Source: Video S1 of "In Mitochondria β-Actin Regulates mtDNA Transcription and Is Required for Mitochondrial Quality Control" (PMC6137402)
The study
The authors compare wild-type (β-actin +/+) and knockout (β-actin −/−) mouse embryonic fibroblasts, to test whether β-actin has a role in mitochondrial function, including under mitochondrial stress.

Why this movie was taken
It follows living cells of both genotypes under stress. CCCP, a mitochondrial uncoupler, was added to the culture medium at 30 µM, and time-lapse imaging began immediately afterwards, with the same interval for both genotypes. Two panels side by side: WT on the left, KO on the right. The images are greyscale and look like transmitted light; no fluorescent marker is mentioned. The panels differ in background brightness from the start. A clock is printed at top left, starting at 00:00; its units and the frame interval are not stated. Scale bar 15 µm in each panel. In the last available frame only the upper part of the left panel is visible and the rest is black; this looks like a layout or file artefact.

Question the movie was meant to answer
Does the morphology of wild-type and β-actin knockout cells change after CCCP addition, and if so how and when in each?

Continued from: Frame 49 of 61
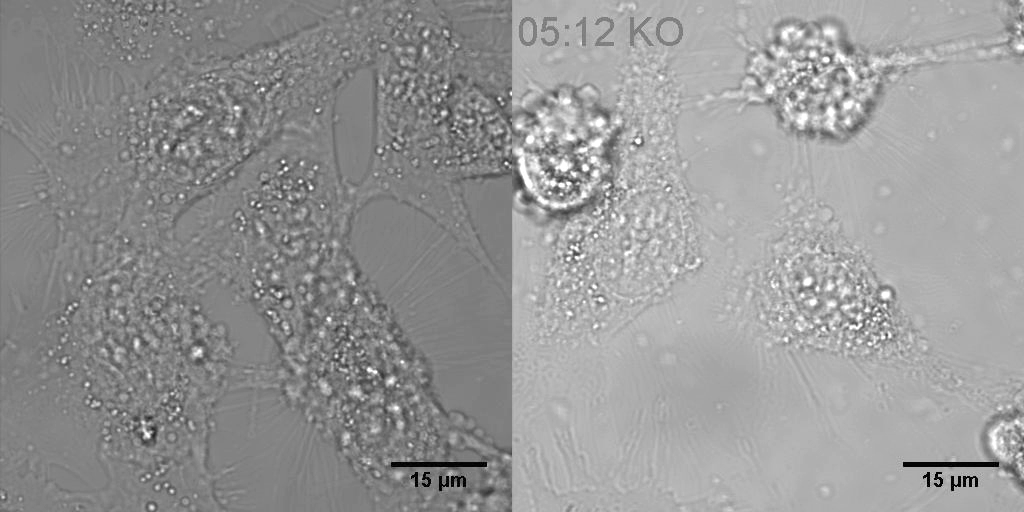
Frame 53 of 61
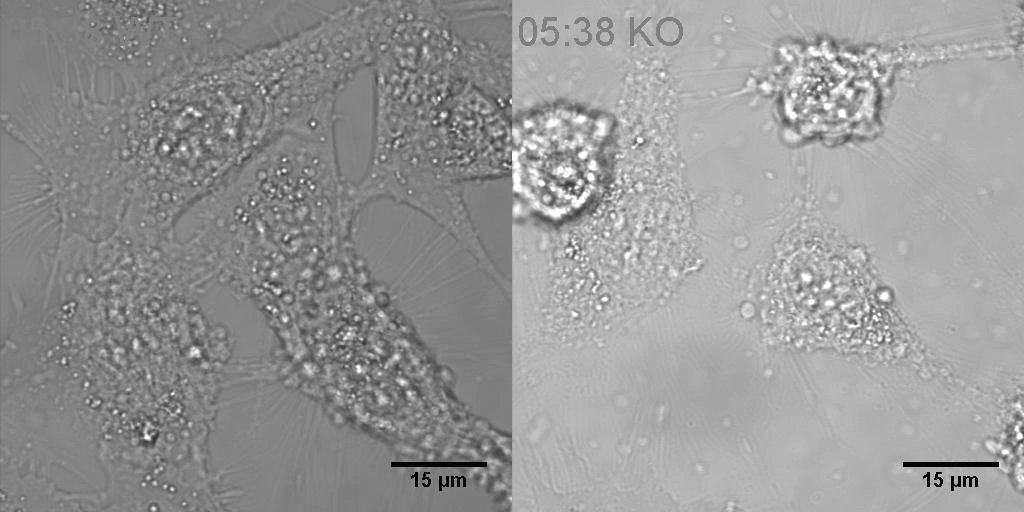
The two compact knockout cells keep turning blebs over, with short smoother phases between outbursts. The upper right-hand cell swaps the blebs across its top for a small one underneath by 05:25; its top flattens by 05:31, and at 05:38 it is angular with fresh blebs along its lower edge and beads on its left tether. The cell at the left edge loses most of its blebs and becomes smooth and thick-bordered by 05:25, then angular. Rebuilt cortex contracting under myosin probably explains this, so these cells still have some ATP and contractility.

The lower right-hand knockout cell carries vesicles near its margin, either blebs or debris. Its tail is visible again at 05:38, so its earlier fading was probably focus, not detachment. The left-hand cell stays flat; its nuclear outline fades, but so do the substrate fibres, again suggesting focus.

In wild type, the lower right-hand cell abruptly releases its lower margin: after creeping inward slowly, the edge jumps back about 5 µm between 05:31 and 05:38, becoming smoother and thicker over bare, fibre-marked ground. Such a step fits a row of adhesions giving way under stored tension rather than mild contraction. Its opposite margin starts to push into the open gap, and its neighbours stay broad.

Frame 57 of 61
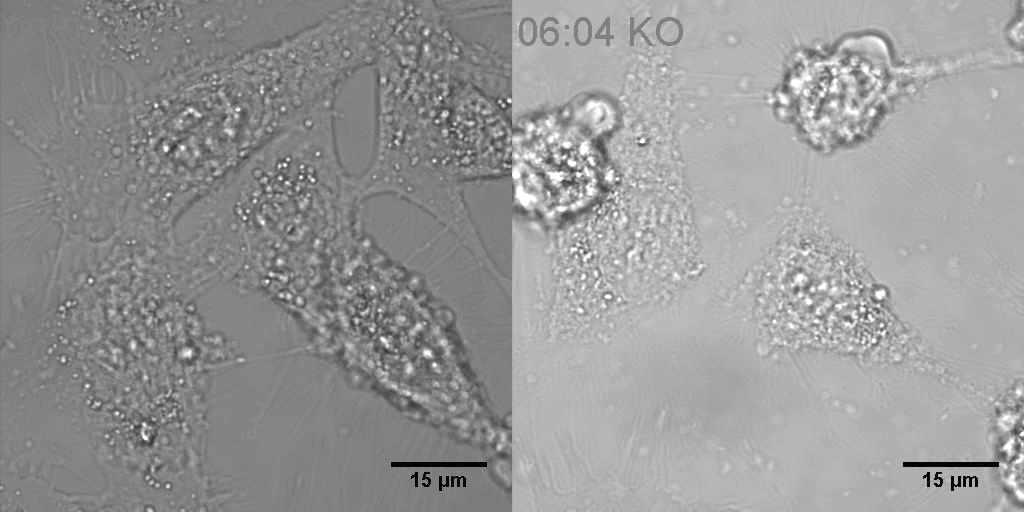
The lower right-hand wild-type cell is now contracting and shifting as a whole, following the abrupt release of its lower margin at 05:38. That margin withdraws a further 7 µm or more by 06:04, leaving one thin strand to the neighbouring cell, while its opposite lumpy margin moves about 5 µm over the retraction fibres in the open gap. Its arm narrows and its body thickens. Loss of anchorage on one side, with residual tension pulling toward the remaining attachments, probably explains this lopsided shift. The other wild-type cells stay broad.

The compact knockout cells keep blebbing. The upper right-hand cell becomes rounder, loses its lower blebs and inflates one large clear bleb beside its right tether by 06:04. In the cell at the left edge, a bleb emerges by 05:57 and enlarges by 06:04, again fitting local cortical failure under pressure. The left-hand cell remains flat, so knockout responses stay uneven, but full rounding is still seen only in knockout cells.

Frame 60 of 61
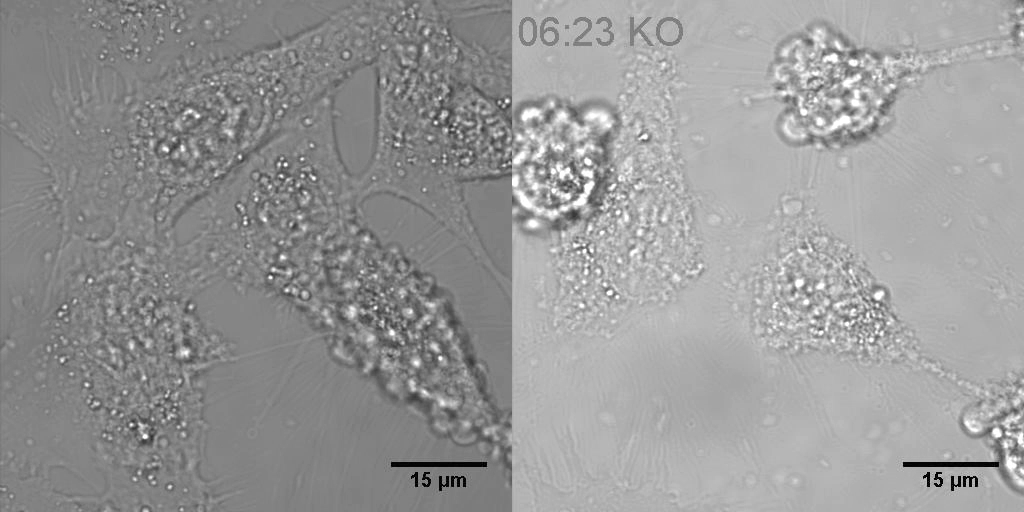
Blebbing now spreads around the lower right-hand wild-type cell, bringing its behaviour closer to that of the compact knockout cells. At 06:04 this cell was thickened and only lumpy. By 06:10 rounded bulges line the margin it has been withdrawing, and by 06:23 they crowd both long sides and the tapering arm. As anchorage falls and the body contracts, rising pressure probably lifts membrane off a weakened cortex, so β-actin may delay or limit this response rather than prevent it. The cell remains elongated and tethered, and its wild-type neighbours stay broad.

The compact knockout cells keep turning blebs over. The upper right-hand cell's large bleb shrinks by 06:10 and is gone by 06:17, and a clear one appears on its lower left by 06:23. The cell at the left edge replaces its single bleb with a shifting cluster, and the corner cell also blebs. The lower right-hand cell bears a small vesicle at its tip from 06:17, a bleb or debris. The left-hand cell stays flat, so genotype alone does not set the timing.

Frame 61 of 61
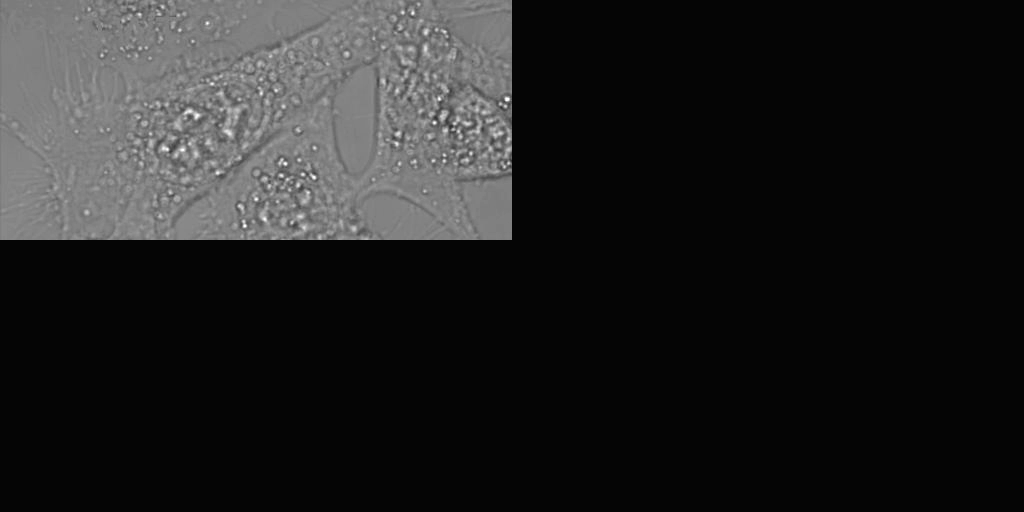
The upper wild-type cells still hold their spread shape and contacts at the end of the movie. The oval opening between them keeps its smooth outline, and the thin lamellae around it neither retract nor bleb. Granules near the nuclei shift slightly, as before, so these cells probably still have enough ATP, adhesion and cortical support to stay flat, although mitochondrial function itself cannot be read from this image. The blebbing wild-type cell is almost entirely cut off and the knockout panel is missing, so this frame says nothing about whether either recovered or died.

Up to 06:23, CCCP was followed by retraction, rounding and cycling blebs in several knockout cells, while most wild-type cells stayed broad. One wild-type cell was the first of all to retract, blebbed locally from about 02:03, and contracted and blebbed over most of its margin only at the end. This fits β-actin helping cells resist the stress, but few cells are shown, one knockout cell stayed flat, and without untreated controls the movie cannot separate the CCCP response from pre-existing differences in spreading or contractility.

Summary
Fibroblasts stay flat while adhesions and an intact cortex balance actomyosin tension. CCCP collapses the mitochondrial proton gradient, so ATP for actin turnover and myosin must come increasingly from glycolysis. Most cells of both genotypes hold their shape until about 00:52, but one wild-type cell retracts from the first frames.

That cell draws back about 6 µm by 00:52, loses its lamellar bridge (00:58–01:05), stops near 9 µm and becomes an elongated, lumpy body. The left-hand knockout cell's lower lamella shortens slowly from about 01:05 and lets go at 02:42–02:55. The upper right-hand knockout cell releases its lower margin between 01:57 and 02:10 and contracts over its retraction fibres, and another knockout cell draws in from 02:23. Blebs appear in wild type by about 02:03–02:10 and in knockout from about 02:23–03:02; compact knockout cells at the upper right, left edge and lower right corner then form and retract blebs until 06:23. The retracted wild-type cell releases its lower margin abruptly at 05:31–05:38, contracts, and blebs widely at 06:10–06:23, while its neighbours stay broad. Failing adhesion, contraction and a locally weakened cortex probably explain this sequence; mitochondria themselves cannot be identified.

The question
Partly. Morphology changes in both genotypes, but more extensively in knockout cells. Wild type retracts first, in one cell and steadily from the start (frames 1–12), perhaps beginning before imaging. Knockout cells contract (frames 19–22), retract more widely (frames 23–30), round up (frames 30–34), and bleb in cycles (mainly frames 36–60, with the first blebs at frames 23–30). Most wild-type cells remain spread, although the retracted one blebs locally from about frame 20 and contracts and blebs widely late (frames 53–60).

β-actin may therefore limit rounding and the spread of blebbing under CCCP rather than its onset, but few cells are shown, baseline spreading and gaps differed, and one knockout cell stays flat. No untreated or rescued cells are included, and frame 61 lacks the knockout panel.

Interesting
1. The response may be very fast. Granules move only about 0.2 µm between frames and blebs grow and shrink over about three to five frames, which fits a clock in minutes and seconds (about 6.5 s per frame, 6.4 min in all) better than hours and minutes; this is a guess. If so, shape changes fall within the few minutes in which uncoupled cells, in other work, assemble actin around mitochondria and raise glycolysis (PMC12550048), and repeated bleb retraction means cortex repair still has ATP, though apoptotic cells bleb too. Test with an ATP sensor, 2-deoxyglucose, ROCK or myosin inhibitors, a caspase reporter, and imaging before CCCP.

2. Retraction comes before blebbing in the upper right-hand knockout cell and the lower right-hand wild-type cell. Losing anchorage may raise cortical tension and pressure, making blebs a consequence of detachment. The order is clear in these two cells; causation is a guess. Test by imaging paxillin, F-actin and myosin together, or by confining cells to adhesive micropatterns under CCCP.

3. Responses vary within each genotype: the blebbing wild-type cell borders open space, while its broad neighbours keep more contacts, yet one knockout cell stays flat despite gaps and losing its lower lamella. Contacts, adhesion strength or energy reserve might set the threshold. Confidence is low. Test by varying plating density and tracking many cells with membrane-potential and ATP reporters.

